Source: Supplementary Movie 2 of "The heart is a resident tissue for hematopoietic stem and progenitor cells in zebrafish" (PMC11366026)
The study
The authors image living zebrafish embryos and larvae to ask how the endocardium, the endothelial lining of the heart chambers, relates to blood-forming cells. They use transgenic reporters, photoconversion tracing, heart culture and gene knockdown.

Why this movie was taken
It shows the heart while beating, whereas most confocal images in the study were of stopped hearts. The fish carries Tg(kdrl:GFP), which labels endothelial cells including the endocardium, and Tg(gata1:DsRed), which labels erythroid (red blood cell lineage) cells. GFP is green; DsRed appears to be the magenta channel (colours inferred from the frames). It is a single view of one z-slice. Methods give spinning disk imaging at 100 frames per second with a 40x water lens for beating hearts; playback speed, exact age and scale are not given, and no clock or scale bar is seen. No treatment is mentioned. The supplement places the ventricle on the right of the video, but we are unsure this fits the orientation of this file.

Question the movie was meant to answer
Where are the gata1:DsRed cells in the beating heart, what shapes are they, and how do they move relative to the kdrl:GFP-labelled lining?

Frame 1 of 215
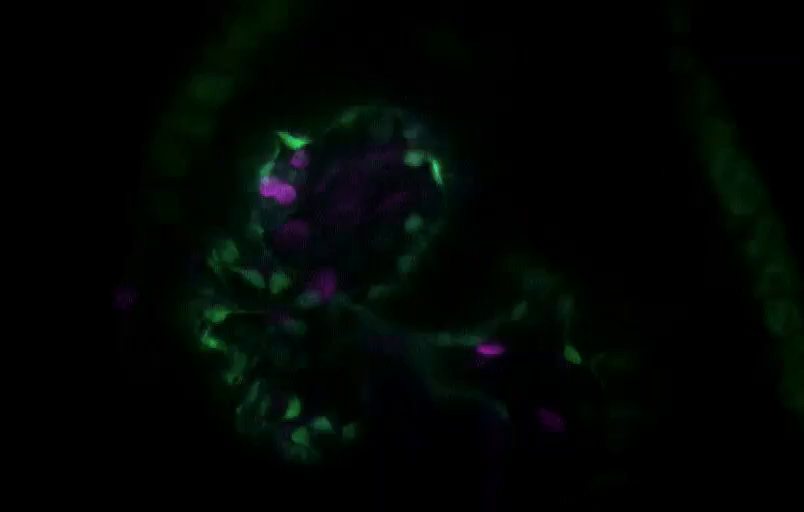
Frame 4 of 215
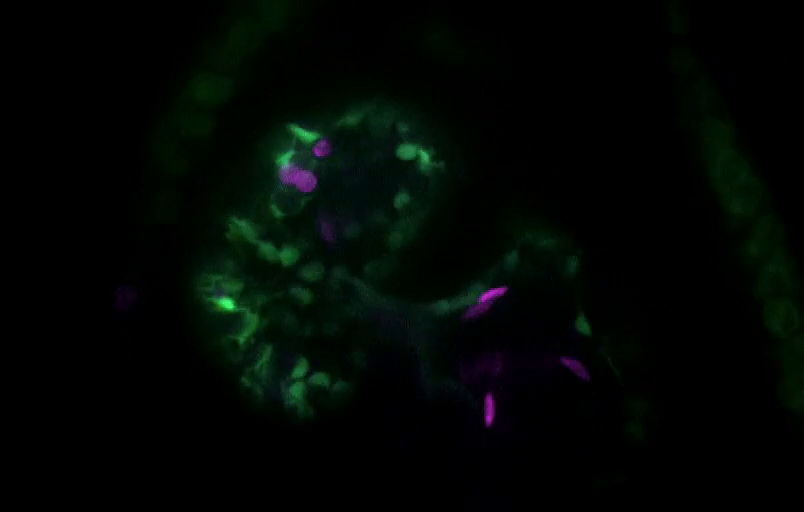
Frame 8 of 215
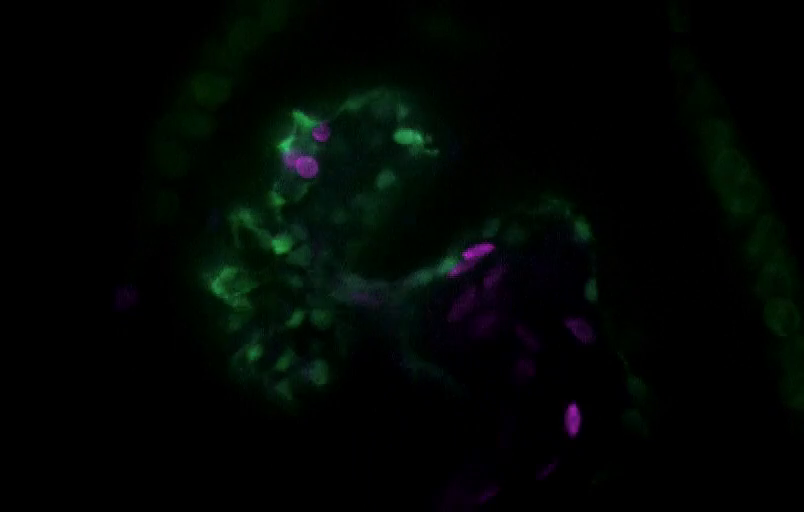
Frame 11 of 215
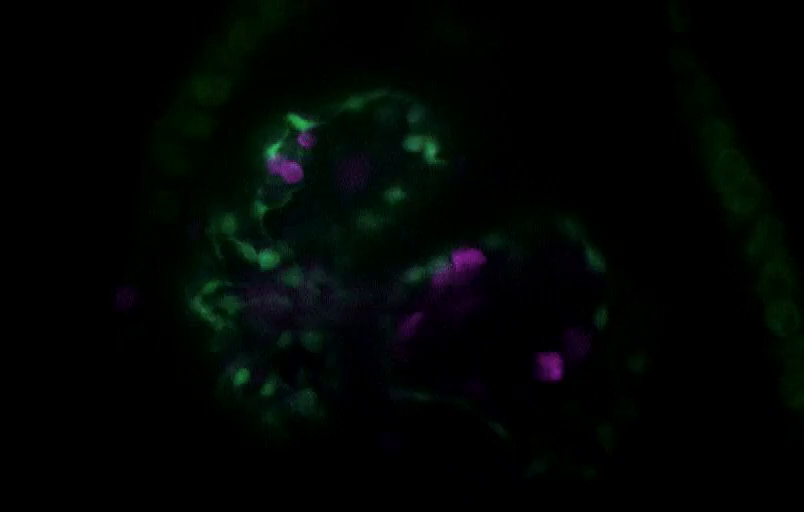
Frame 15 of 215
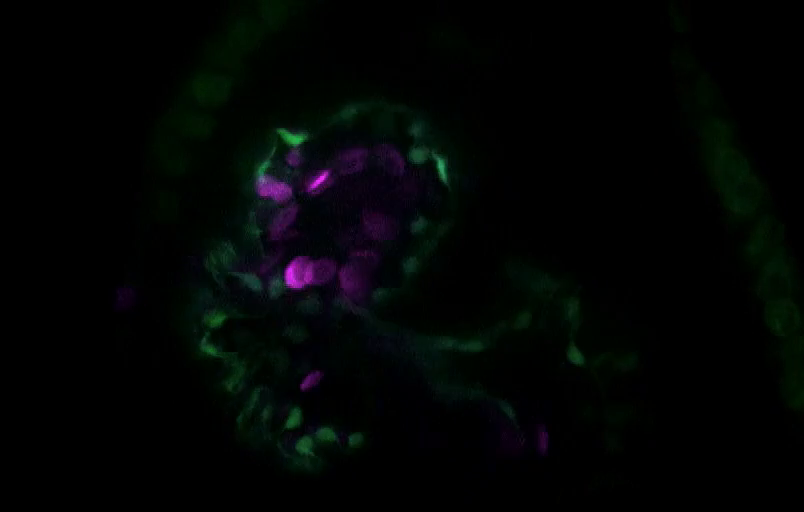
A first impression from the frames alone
Three rounded erythroid cells stay with the same endocardial cells through about 15 beats while circulating cells are replaced. Frames: at matched phases (1, 86, 198) the trio lies almost exactly where it did before relative to the GFP rim cells, while almost every other ventricular DsRed cell is replaced from beat to beat. Inference: adhesion, endocardial enclosure or local emergence could all cause this. So could earlier capture from the circulation, and the movie does not separate these.

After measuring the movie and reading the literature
Three round blood-lineage cells ride the heart lining
In one zebrafish heart, three rounded red-lineage cells stay beside the same lining cells for about 15 beats while other blood cells stream past, which is what the authors say this movie shows.

What this film cannot show comes first: it cannot test what holds the cells, where they came from, or whether they stay for hours. It is one fish, one plane and about 15 beats.

What it shows is clear. Against the wall of the ventricle sit three rounded DsRed cells, two side by side and a smaller one, next to bright kdrl:GFP lining cells. All three are still there at the end, and the movie is not looped. In matched frames the pair is found 16 of 16 times and the small cell 15 of 16. A persistence test recovers them: 188 of 196 detections for the pair and 164 of 183 for the small cell have a partner in place one beat later, against 1 of 280 for other DsRed cells on that side. Matched positions scatter by about 1-2 px.

The cells ride the wall. At all 14 phases the pair lies 23-26 px from its nearest bright lining cell, while the wall carries it through about 36 px; the small cell swings round its neighbour. An earlier figure of a 25 px change for the pair came from a poor landmark and is withdrawn.

Some measurements went against the simple story. About a tenth of passing detections are as round as the retained cells, so shape does not identify residents. An area measure put the upper lumen out of phase with the lower ventricle; widths between lining cells put them in phase (r=0.90) and agree with the eye. The pair separates cleanly in only half the frames.

In Movie 1, cd41:GFP groups on the wall return one beat later in 22 of 22 detections, over about two beats. No other movie has this reporter.

The first reader's caution was right. Retention is seen; adhesion is inferred from Fig. 5, which counts other progenitor markers in itga4- and vcam1b-deficient hearts, and origin from Figs 2-4.

The finding is the stated purpose of the movie. Its legend and the Results describe rounded progenitors stably attached to ventricular endocardium, and Fig. S3A shows them at the same site. Only the dwell numbers are added, with a note that the legend's right and left do not fit this file.

One loose end: GFP outlines, including a space without DsRed below the pair, hint at an endocardial pocket like that known in the larval kidney. A single plane cannot decide. I score it low.

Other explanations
1. Held in an endocardial or trabecular recess rather than by adhesion: about 0.25, overlaps with the above. For: GFP outlines round neighbouring spaces. Against: one plane cannot show enclosure; Fig. 5 favours adhesion for related cells. 2. Local birth against arrival from the aorta: cannot tell here; the paper supports both (Figs 2-4). 3. Ordinary red cells stuck for a short time: about 0.15; about a tenth of passing detections are equally round and the film is short. 4. GFP bleed-through: rejected for the three cells (pair core red 95, green 37), true of two fixed bright GFP spots at (297,142) and (436,168). 5. Looped footage: rejected.

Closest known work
PMC11366026 (opened; text, figures, supplement): same movie, cells and conclusion. Left as new: only the dwell and turnover numbers and the note on left and right. PMC9391045 (opened at passages): HSPCs lodge in an endothelial pocket in the larval zebrafish kidney; same kind of retention, different organ, cells and reporter. PMC10480477 and PMC12014711 (search abstracts only): endocardial origin of blood cells, not retention.

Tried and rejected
First pair tracker lost the pair (found in 5 of 215 frames); discarded. A second GFP landmark was lost in 71 frames; discarded. My earlier statement that the pair's spacing from the wall changes by 25 px within a beat is withdrawn: phase averages give 23.1-26.0 px. Chamber phase by filled area came out against the reading (upper against lower area r=-0.81; upper against atrium r=-0.81; lower against atrium +0.56). By eye the upper lumen is wide where that measure is small, probably because open contours are not filled; landmark widths gave +0.90. An edge-threshold version was too noisy. Raised green in the three cells (37 and 26 against about 12) is not taken as endothelial origin: haze, bleed-through and compression could give it. Absolute time is unknown: 14 frames at 100 per second would be about 7 beats per second, too fast for a larva.

